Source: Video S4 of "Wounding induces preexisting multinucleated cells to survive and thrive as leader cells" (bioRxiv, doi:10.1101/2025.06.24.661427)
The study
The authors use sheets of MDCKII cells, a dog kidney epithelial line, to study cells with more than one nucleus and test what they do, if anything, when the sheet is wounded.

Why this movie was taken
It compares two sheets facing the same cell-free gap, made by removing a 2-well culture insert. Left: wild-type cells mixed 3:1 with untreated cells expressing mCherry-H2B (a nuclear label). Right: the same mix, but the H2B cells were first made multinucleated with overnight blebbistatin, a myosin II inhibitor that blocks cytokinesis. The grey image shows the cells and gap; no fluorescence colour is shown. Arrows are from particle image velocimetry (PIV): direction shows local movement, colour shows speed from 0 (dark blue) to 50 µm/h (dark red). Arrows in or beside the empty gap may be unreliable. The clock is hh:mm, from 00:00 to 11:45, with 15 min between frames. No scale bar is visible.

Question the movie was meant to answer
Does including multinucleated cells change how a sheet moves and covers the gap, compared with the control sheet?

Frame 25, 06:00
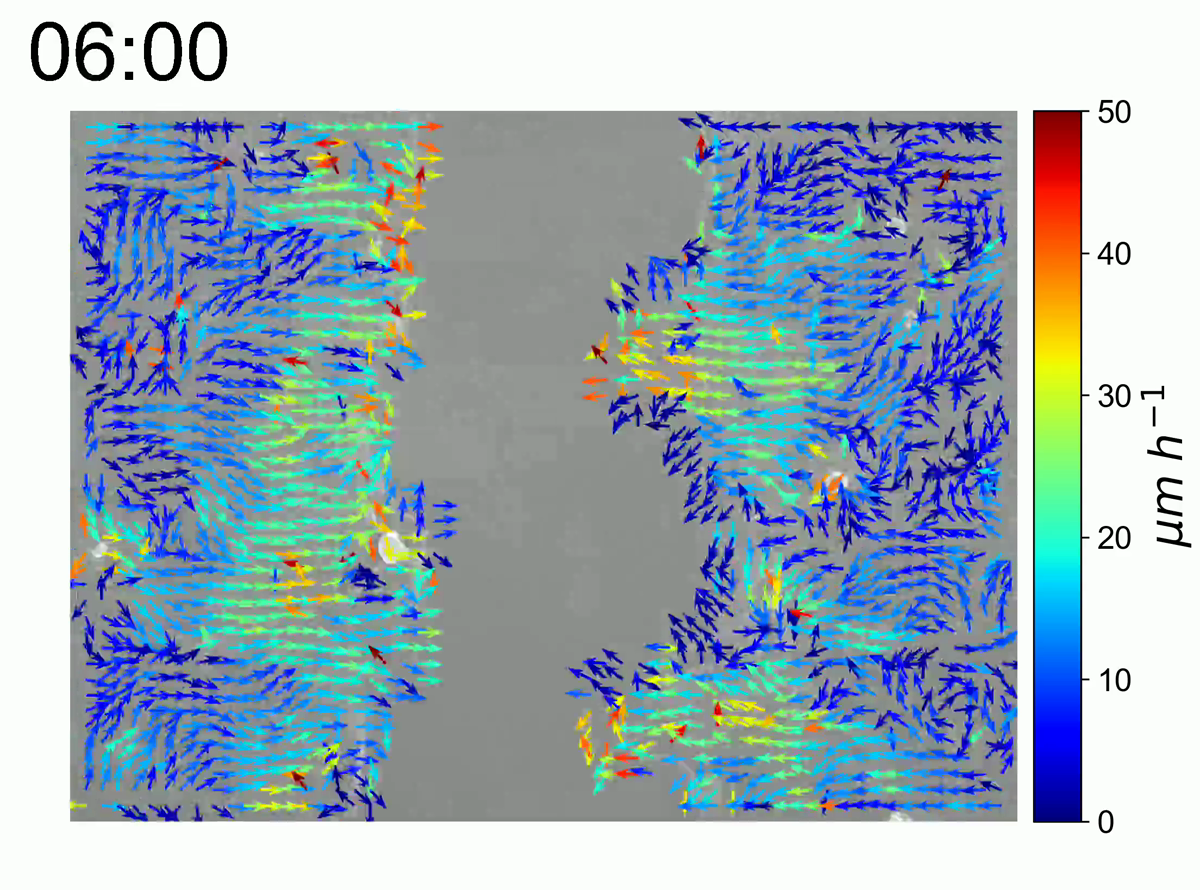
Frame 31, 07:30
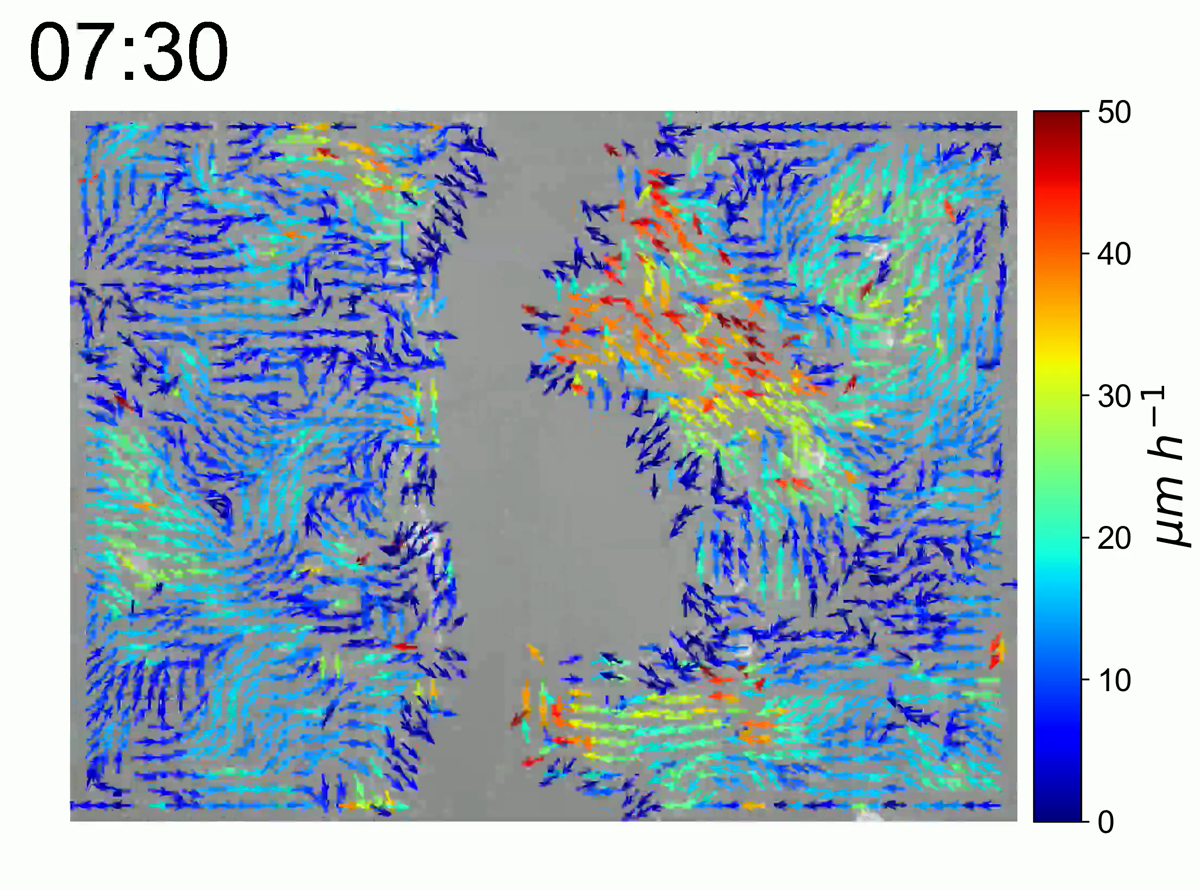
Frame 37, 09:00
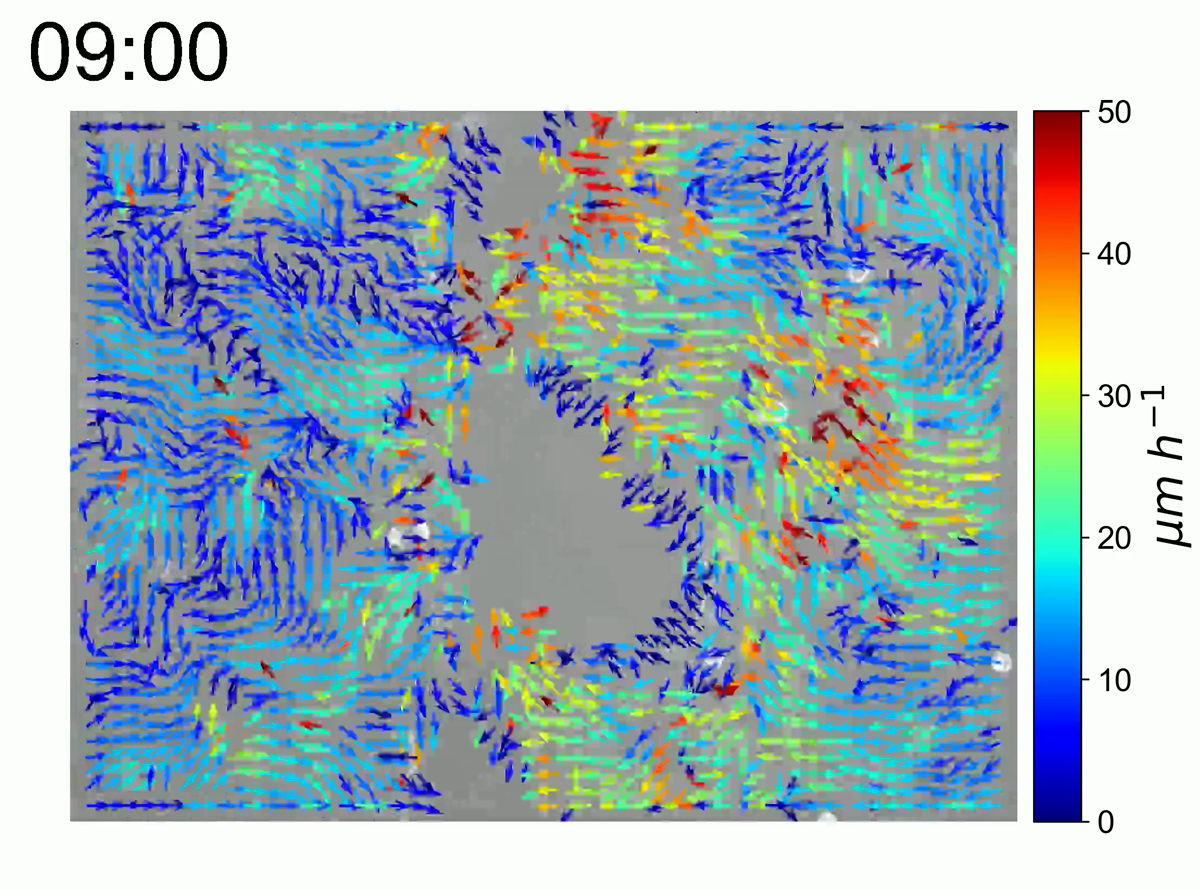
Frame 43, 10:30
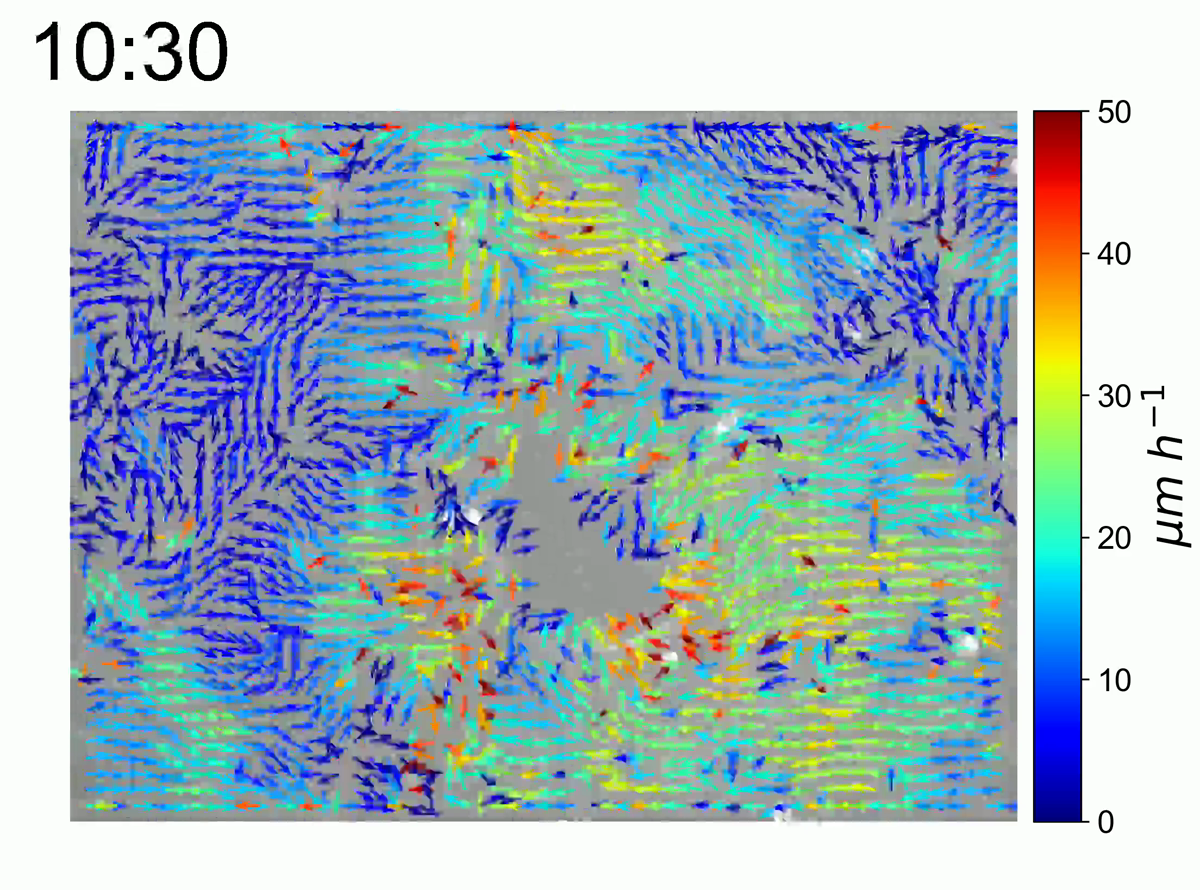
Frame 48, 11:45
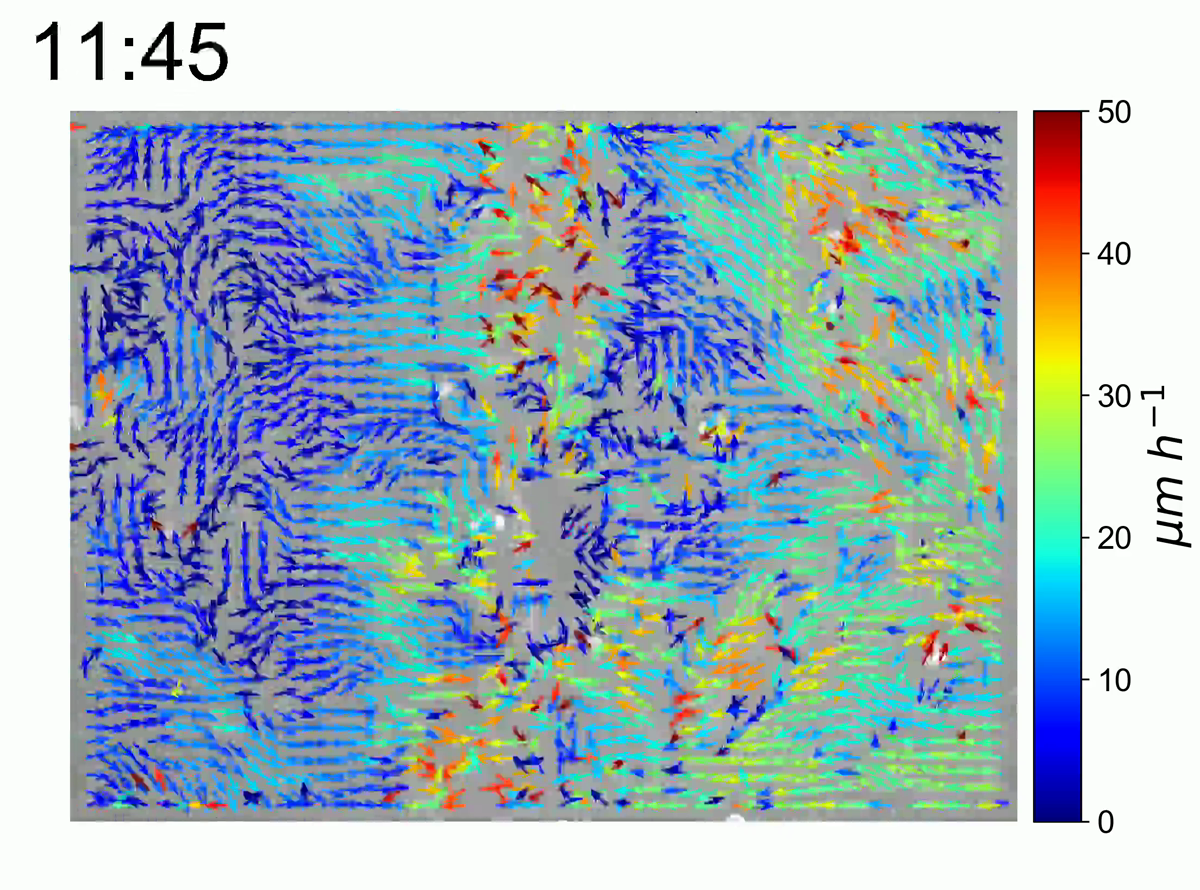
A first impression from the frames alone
Two stalled margins in different sheets restart at about the time the fingers enclose the gap. Seen: the mixed-sheet recess shows almost no net advance between about 06:00 and 09:30, and the control mid-margin stalls from about 06:30 to 09:15. The upper finger reaches the control margin around 09:00, and the lower channel closes around 10:00-10:15. The control mid-margin surges from about 09:30, and the recess starts to advance around 09:45-10:15 and covers most of its distance by 11:45. Known: epithelial gaps with a continuous boundary can combine crawling with actomyosin purse-string tension. Inference: bridging may change the mechanics of both edges. It could complete a tensile ring, let one sheet pull on the other through new junctions, or release followers that the fingers had been diverting. The control surge begins before full enclosure, so first contact may matter more than ring completion. If so, much of the control's late coverage depends on the other sheet, and coverage after 09:00 cannot be compared as if the sheets were independent. Coincidence remains possible with one pair.

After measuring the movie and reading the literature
Gap walls speed up after finger bridging
In one wound movie, parts of two facing cell edges sped up about half an hour to two hours after cell fingers appeared to bridge the gap between them, but at different times and in only some stretches of edge, so whether the bridging caused it is untested.

Whether bridging restarts the walls cannot be tested here: there is one pair, no unbridged control, no ablation and no force or actin image. What can be judged is whether the walls sped up, and in what order.

They did, in part. Gap edges were segmented in every frame. The deep recess of the mixed sheet crept at about 6 µm/h until 10:00-10:15 and then moved several times faster; it had been slow from the start, and clear breaks appear in 1 of 3 recess bands. The control wall slowed to about 8 µm/h and rose to about 26 µm/h at 09:00-09:15 in its lower part, with breaks in 2 of 3 bands and none in the part just below the upper bridge. Phase panels in Fig. 3F show the same late gain without arrows.

The reader's order probably needs changing. Arrow-free space pinched shut above at 08:15 and below at 08:30, and phase at 09:00 suggests lamellae at or near both contacts. If so, the pocket closed before most of the control surge, and 1-1.5 hours before the recess moved. Arrow overhang makes these dates uncertain, and one fit puts the control break at 8.0 h, before pinching.

I prefer staggered local events, at about 45%. Follower motion behind the recess rose well before the wall advanced. Spread from the upper finger is visible in 2 of 4 columns; one column is simultaneous and the one nearest the wall is out of order, and the lower finger was already active. Against my reading, 3 of 4 columns at recess level switch on at 08:30, as the pocket pinches, which a contact trigger would also predict. The control acceleration was exceeded before contact by 3 of 10 bands in its sheet, but by none of the local bands; the recess acceleration by 4 of 10, again none local. A ring mechanism is also open: the pocket as a whole shrinks faster from about 09:30, although the recess margin was already bright at 06:00.

The paper shows this pocket but does not discuss it; its nine-pair average has no control step near 09:00 (Fig. 3G). The one other pair whose bridging I could see, in stills, shows no obvious surge (Fig. 4E). Curvature-dependent edge speed (PMC4510701) and altered flow after collision (PMC9276766) are published. What remains is a dated coincidence in one pair, and a caution: its coverage after about 08:30 may not represent two independent sheets.

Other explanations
A. First contact changes one or both sheets (about 27%). For: pinching 08:15-08:30, mixed follower onset 08:30 in 3 of 4 columns, control break 9.0-9.25 h. Against: rows 412-472, just below the upper bridge, show no clear break; accelerations as large occur before contact in 3 of 10 control bands; one pair. A fit with a longer window puts the control break at 8.0 h, before pinching.
B. Completed ring or purse-string (about 18%). For: bright smooth concave margin at 09:00, bright pocket walls at 12:00; pocket area falls faster from about 09:30. Against: the recess margin is already bright at 06:00, recess motion lags apparent enclosure by 1-1.5 h, walls start about an hour apart. If true sealing came later than the mask suggests, this objection weakens.
C. Measurement artefact, arrow overhang or corner filling a row band, as main cause (about 10%). Against: phase panels also show the late gain.
Release of diverted followers cannot be separated from the preferred account.

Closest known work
Nearest opened: PMC4510701 (passages), MDCK gaps: crawling plus purse-string, edge speed set by curvature, protruding regions can halt until neighbours catch up. Same: uneven edge speeds and pauses within a gap. Differs: patterned closed gaps, no contact event, and its recessed edges are fast whereas this recess was slow until about 10 h.
PMC9276766 (passages opened): colliding sheets change flow after contact and later act as one. Differs: longer timescale, no finger-enclosed pocket.
PMC12527913 (passages opened): concave edges use purse-string-like movement, convex edges crawl; no bridging.
PMC4309897 and PMC8126771: abstracts only.
Left as new: only the dating of edge speed against finger bridging in 1 pair; no mechanism. Backward-spreading motion in MDCK sheets is recalled knowledge, not checked here.

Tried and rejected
True stall of the control mid-margin: rejected, it slowed, and in 2 of 3 bands only. One common restart time: rejected, about 9.0-9.25 h against 10.0-10.25 h. Full enclosure only at 10:00-10:15: doubtful. My earlier claim of a clean wave from the upper finger: narrowed, ordered in 2 of 4 columns. My earlier claim that the control surge is no larger than prior fluctuations: narrowed, 3 of 10 bands exceed it but none of the local ones. Gap grey level as lamella detector: unusable, steps follow compression. Control rows near 592-640: unusable, mask jumps. First base-rate script failed and was rerun. Five searches returned no paper on edge restart after bridging; not proof of absence.

